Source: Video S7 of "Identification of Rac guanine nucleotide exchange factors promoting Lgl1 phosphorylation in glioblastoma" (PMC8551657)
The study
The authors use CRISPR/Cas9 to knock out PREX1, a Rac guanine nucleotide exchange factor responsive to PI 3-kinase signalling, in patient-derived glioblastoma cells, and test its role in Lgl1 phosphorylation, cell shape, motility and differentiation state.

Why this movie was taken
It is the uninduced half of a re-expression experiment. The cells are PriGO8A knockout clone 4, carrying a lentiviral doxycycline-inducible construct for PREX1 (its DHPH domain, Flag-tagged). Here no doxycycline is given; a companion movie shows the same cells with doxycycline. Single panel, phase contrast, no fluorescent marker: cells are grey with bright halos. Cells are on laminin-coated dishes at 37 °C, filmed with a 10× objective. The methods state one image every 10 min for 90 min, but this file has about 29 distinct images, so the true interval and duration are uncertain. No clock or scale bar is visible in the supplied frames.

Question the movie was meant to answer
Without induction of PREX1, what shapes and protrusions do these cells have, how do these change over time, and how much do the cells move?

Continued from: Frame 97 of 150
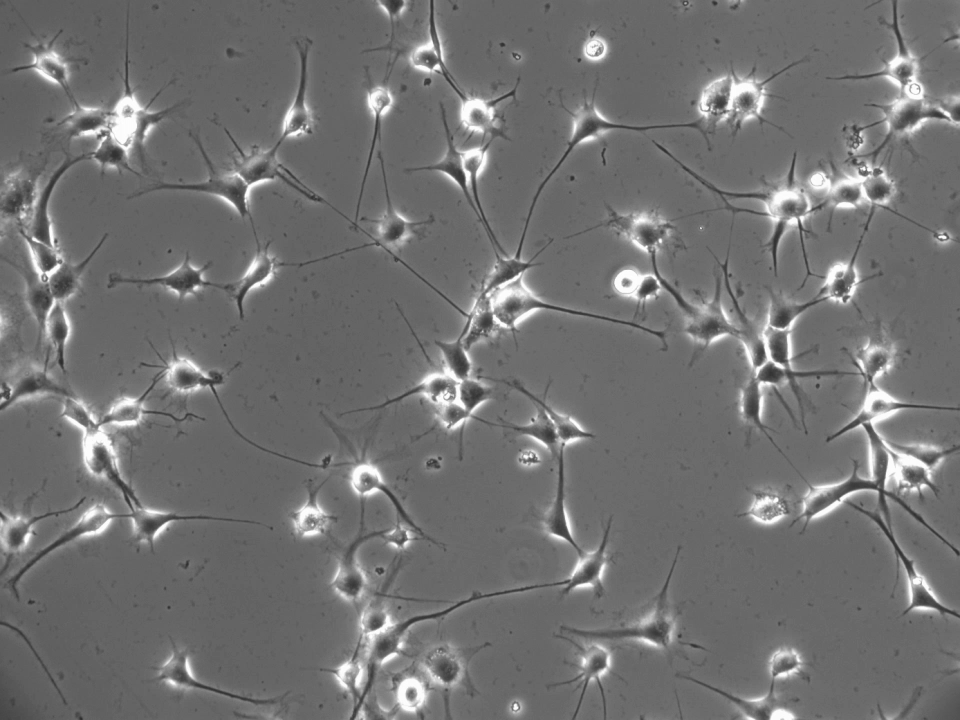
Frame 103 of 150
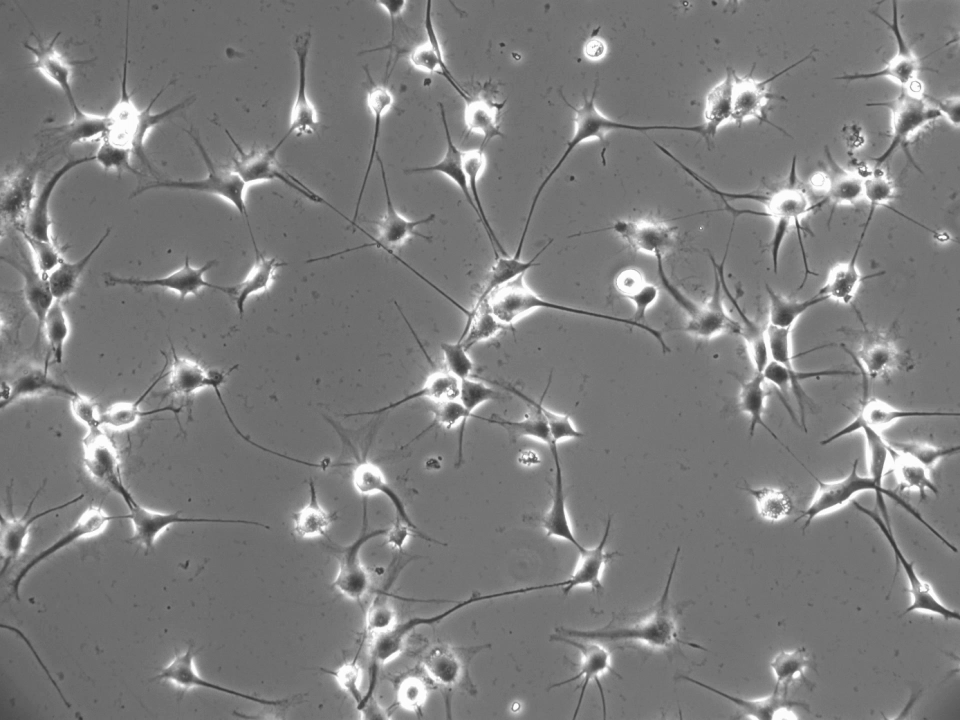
The cells are breaking process contacts and redirecting protrusions, with little net travel. At left, a cell has lost the thin bridge to its right-hand neighbour; the strand still joined to that neighbour now ends in open space, so the link gave way near the left-hand cell. At right, a process reaching the flat, ragged cell has come free and swung aside, probably released from tension as its tip adhesion failed. The upper-central rounded cell has withdrawn its forked arm into a spiky edge, and two linked somata at left have become more compact.

Beside the central-right round cell, the dark neighbour has gathered several spikes into one tapering foot and moved slightly in that direction, as expected if local actin assembly and adhesion pull its soma. The round cell barely follows and remains undivided, so it is not firmly coupled. Nearby, the ragged cell has elongated, with a dark knob at one end. A compact cell near the bottom right has flattened, again showing that spreading persists.

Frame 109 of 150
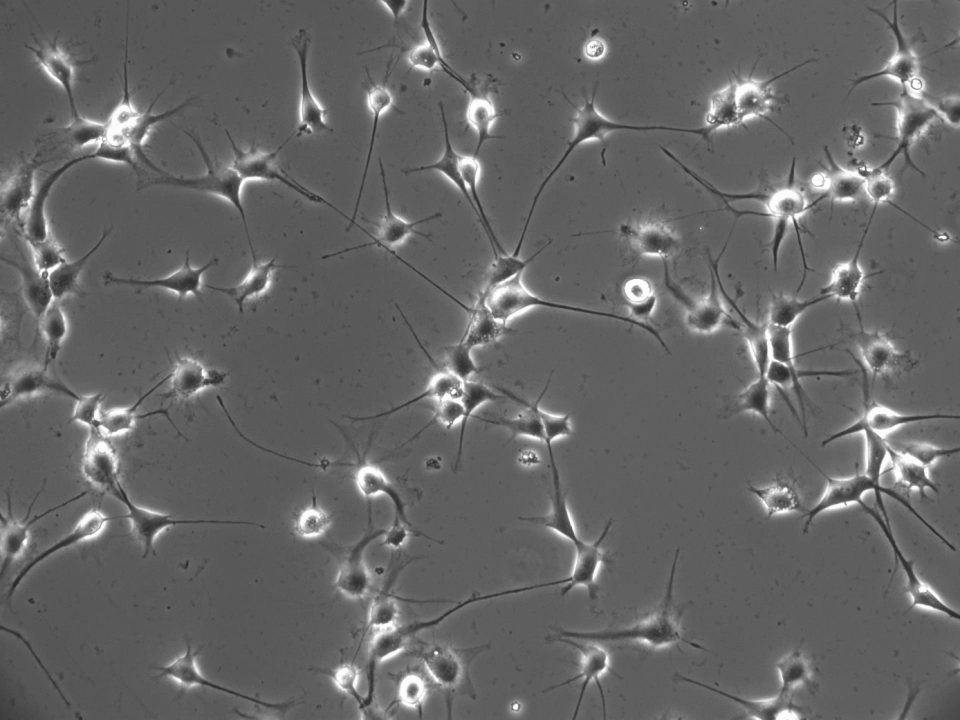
Re-spreading is the more common change this interval, one long contact has failed, and one cell has probably divided. In the upper-left cluster, the sphere that had stayed round since early in the movie now shows two dark centres side by side where there was one. Two daughters from a mitotic cell is the likeliest reading, although a neighbour coming into view beneath it is possible without a nuclear marker.

The two linked somata at left, which had just become compact, are angular again. The upper-central rounded cell, after losing its forked arm, has sent a tapering foot downward, and the vesicle-filled cell at lower right has pulled out into spiked corners. In the lower-centre pair, the upper cell has grown a new side process. Halos dimmed everywhere, so I rely on these outlines. Renewed integrin grip and local actin assembly probably drive them without induced PREX1, making compaction a recurring, reversible state.

At left, the long process from the lower-centre cell has come off the ragged soma it reached and now ends free, still extended. It did not recoil far, so adhesion along its shaft probably holds it.

The dark neighbour of the central-right round cell has drawn its soma down over its foot, onto the central cluster's long process. The round cell shifts in the same direction this time, so the two may stick loosely. It remains undivided.

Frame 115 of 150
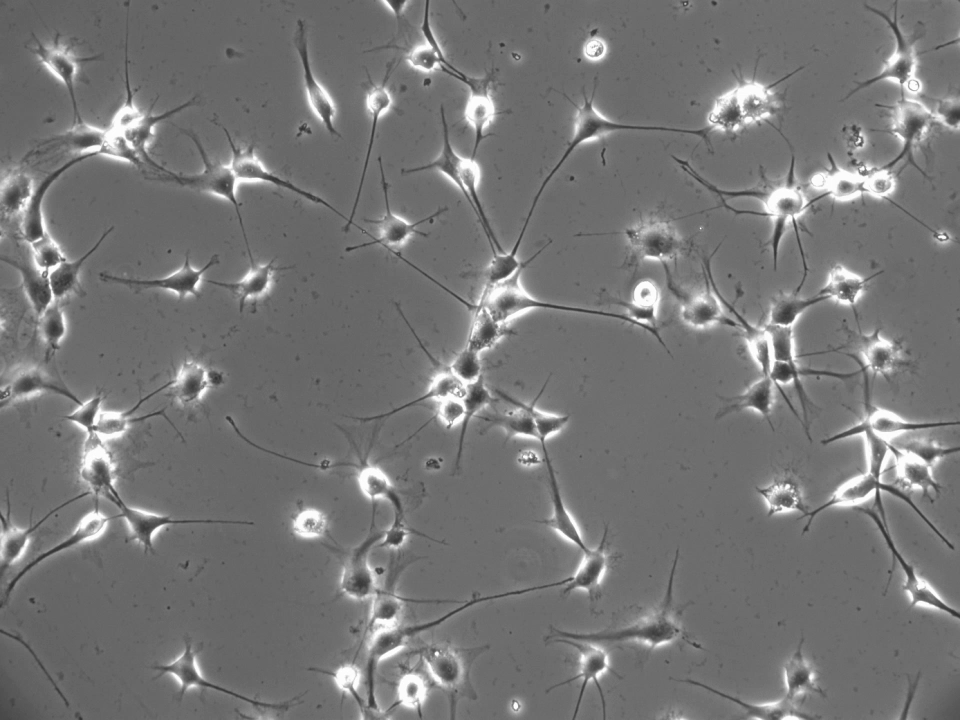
Contacts under tension are failing again, and the cells that lose them become more compact. At upper right, the outer of the two cells beside the small round one has lost the long process that ran down to its neighbour; it and the cell next to it are now rounder. In the right cluster, the lowest cell has lost the fine thread reaching the broad cell below and has put out a ragged side process in a new direction, so protrusion is redirected rather than stopped. The broad cell has narrowed into a spindle. Tip release with actomyosin contraction probably explains the losses. Halos brightened generally, so I rely on outlines.

The lower-left rounded cell has withdrawn its upward process and is round again, so its re-spreading was only transient. The freed process at left has retreated slightly, which fits residual grip along its shaft.

Two cells behave differently. In the upper-left cluster, the two bodies from the former sphere are darkening and flattening, as daughters do when they regain adhesion after mitosis. Nearby, a spindle cell moves its soma away from adjacent debris along its long process, whose fanned tip keeps advancing, and trails a pointed tail behind. Here a leading process does pull a soma along. Most other somata stay put, and the central-right round cell remains undivided on its neighbour.

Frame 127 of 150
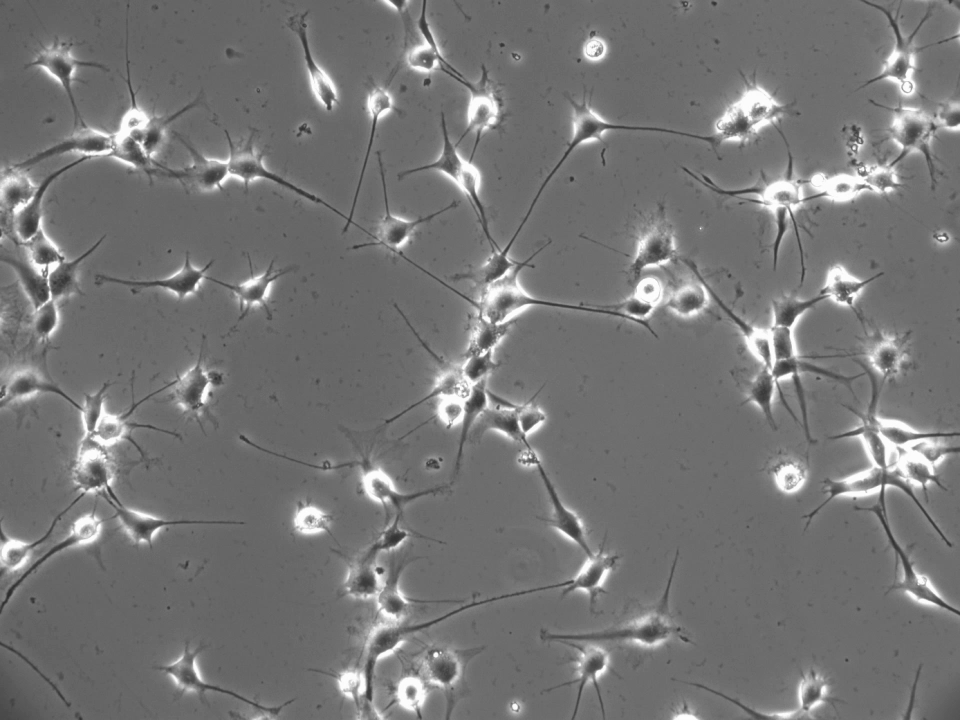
The cells are reorganising contacts around the central-right round cell, with protrusions still turning over faster than somata travel. A process from the right cluster's left edge has swung and lengthened until its tip reaches the ragged cell. The compact cell between them has lost its arms and slid toward the round cell, while the ragged cell's fringe is now concentrated on its far side. Freed tension could explain the slide, and local actin assembly the one-sided fringe. The round cell is still undivided.

At upper right, the thread to a speck of debris shortens abruptly to a knobbed stub and then disappears, consistent with recoil after its tip released. On the left, one cell has lost the fine link to the cluster above. The lower-centre cell has swapped its curved downward arm for a side process, so protrusion is redirected.

The vesicle-filled cell at lower right spread only briefly: it has lost its spiked corners, rounded and shifted slightly upward. The upper-left spindle cell, by contrast, keeps its polarity. Its tail shortens, its soma edges forward and its leading process still ends in a fan, the arrangement expected when the front grips laminin more firmly than the rear.

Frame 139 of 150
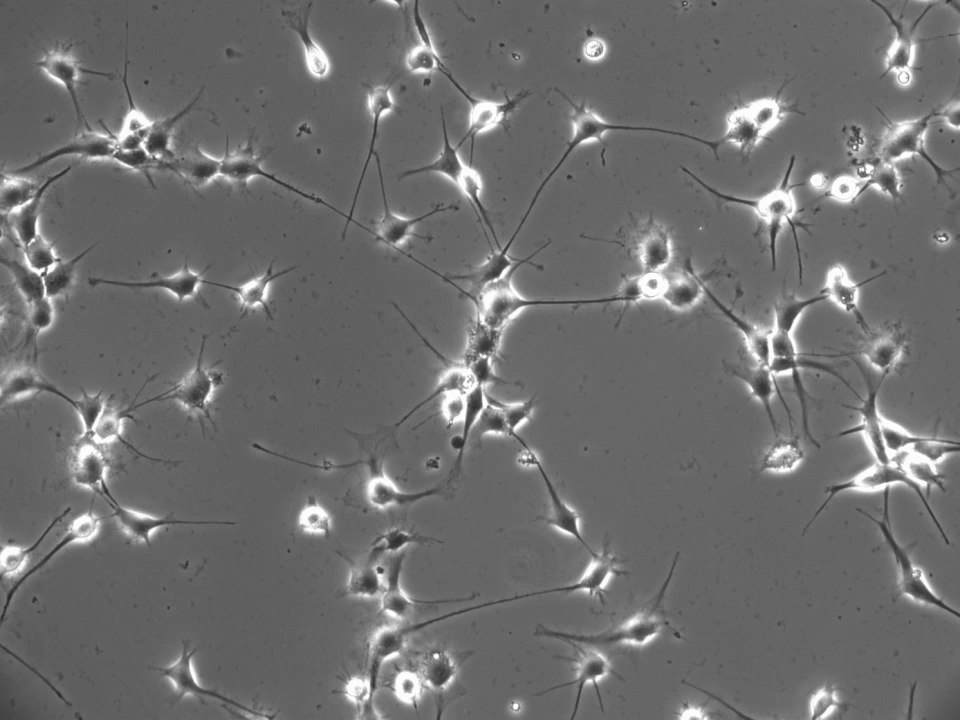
Tension keeps breaking the contacts between cells, and the cells freed this way either contract or spread again. At upper right, the spindle-shaped neighbour of the star-shaped cell rounds up first, while the thread from the star to the compact pair above thins. By the end the neighbour is a bright sphere, and both the arm that joined it to the star and the thread are gone, leaving an upward stub. At left, a process that had reached the ragged soma now ends free. Tip release under actomyosin tension probably explains these losses.

The spindle cell at upper left pulls in its tail late in the interval, and its soma moves forward by more than its own width along the leading process. This fits rear release followed by somal pull; in migrating neurons, leading-process tension and weaker rear adhesion move the soma in the same stepwise way [PMC7490296].

Spreading continues: the vesicle-filled cell at lower right has flattened into a ragged oval near the cluster's downward processes, and an upper-right cell has broadened and stretched, so adhesion and actin assembly still recover without induced PREX1.

The dark neighbour of the central-right round cell has lost its tapering foot and partly uncovered its soma, while the round cell now sits closer to the ragged and compact cells, still undivided.

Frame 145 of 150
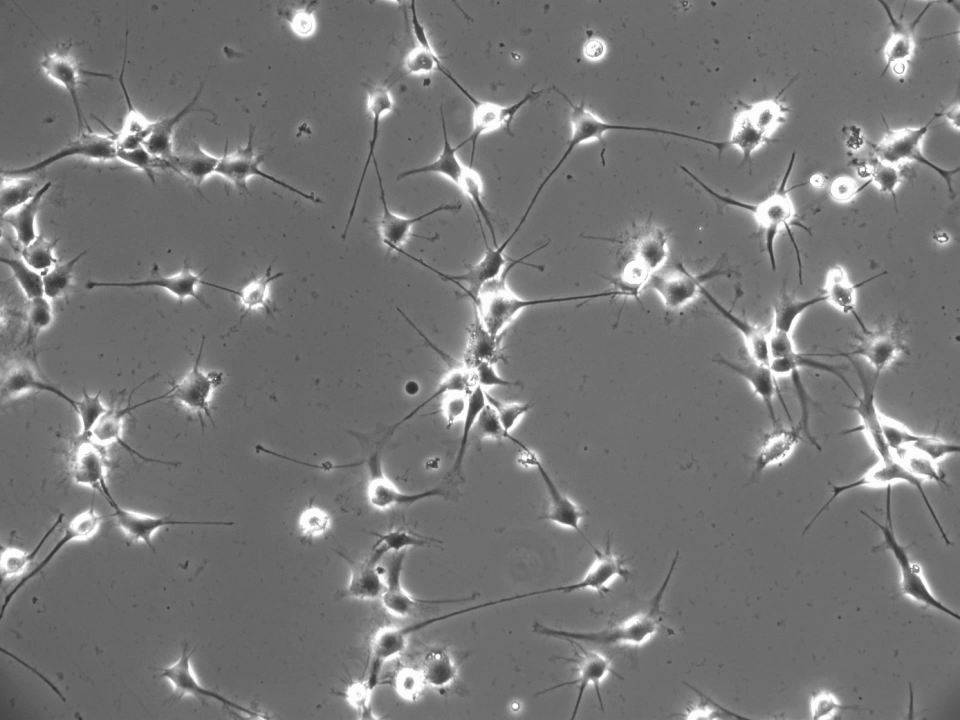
Tension and adhesion keep resolving in opposite directions in different cells. The upper-left spindle cell makes its largest forward step: its soma jumps nearly two soma widths to the fanned end of its leading process, takes up the process and becomes a bright sphere with a few short spikes. Contraction along the leading process while its tip still held could produce this; the rounding could also mark detachment or the start of mitosis. The long link between the upper-left cluster and the central group has broken. The stretch on the cluster's side now ends in a knobbed tip, while the cell in the gap still holds a process to the central group. A cell at far left has also shortened its upper process. Tip release under actomyosin pull probably explains these losses.

The compact cell beside the central-right round cell is spreading again, with a broad, ragged fan on its far side. This suggests Rac-type branched actin assembly can still occur without induced PREX1, barring leak. The round cell has shifted away from it, still undivided. The vesicle-filled cell at lower right has lengthened along the cluster's processes. Most other somata remain in place.

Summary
These laminin-attached glioblastoma cells balance actin-driven protrusion and adhesion against contractile tension. At frame 1 most are spread, with compact somata, long tapering processes and a few ragged skirts. By frame 25, tips and contacts are turning over faster than most somata move. A linked pair near the bottom centre advances through frames 13-43, then its lower cell largely stalls by 61. From 43 onward contacts often fail and cells contract, but rounding is sometimes reversible (61, 97, 109). The area covered by cells falls by about 27% and total process length by about 31% between frames 1 and 145, although some long processes persist and a new fan still forms. One upper-left cell rounds by 37 and probably divides by 109, its two bodies flattening by 115. Adhesion failure under actomyosin pull is my inference, since neither is labelled. The file holds 25 distinct images, each repeated six times. At the stated 10 min they would span 240 min, not 90; the paper's parental and clone 4 movies hold 10 images, which matches 90 min.

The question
Without doxycycline, cells are mostly branched, bipolar or compact; they make long processes, short spikes and occasional ragged sheets, which extend, swing and retract repeatedly (frames 1, 25, 67, 109, 145). Movement is low and uneven. The upper-central anchored cell barely moves, the bottom-centre pair's lower cell travels about five soma widths by 61, and an upper-left spindle cell travels about seven over the movie with its fanned process in front. True speeds need the interval and scale. In the doxycycline companion, covered area stays level and the scene changes faster from image to image, which fits a role for PREX1; knockdown also slows PriGO8A cells in other work [PMC5352422]. Each condition is one field, and leaky expression is unchecked.

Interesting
First, some somata slide along their own processes. The upper-left spindle cell extends a fanned process, then its soma follows in steps, the largest after it loses its tail (139, 145); a cell near it slides down its own process by 109. This resembles neuronal nucleokinesis; I am confident of the movement, not the motor. Track labelled nuclei while inhibiting myosin II or dynein.

Second, the population steadily retracts. Covered area also falls in the parental and clone 4 movies over their shorter span, so PREX1 loss alone may not explain it; light, drifting culture conditions or intrinsic contractility could. The trend is clear, the cause is not. Compare lower light doses, with and without doxycycline, in repeated fields.

Third, rounded cells have different fates. The upper-left sphere probably divided, the lower-left cell tried twice to spread and failed, and the central-right round cell stays round and undivided throughout. That last cell could be arrested in mitosis, dying or loosely attached. Image a chromatin marker with annexin V, over a known interval.

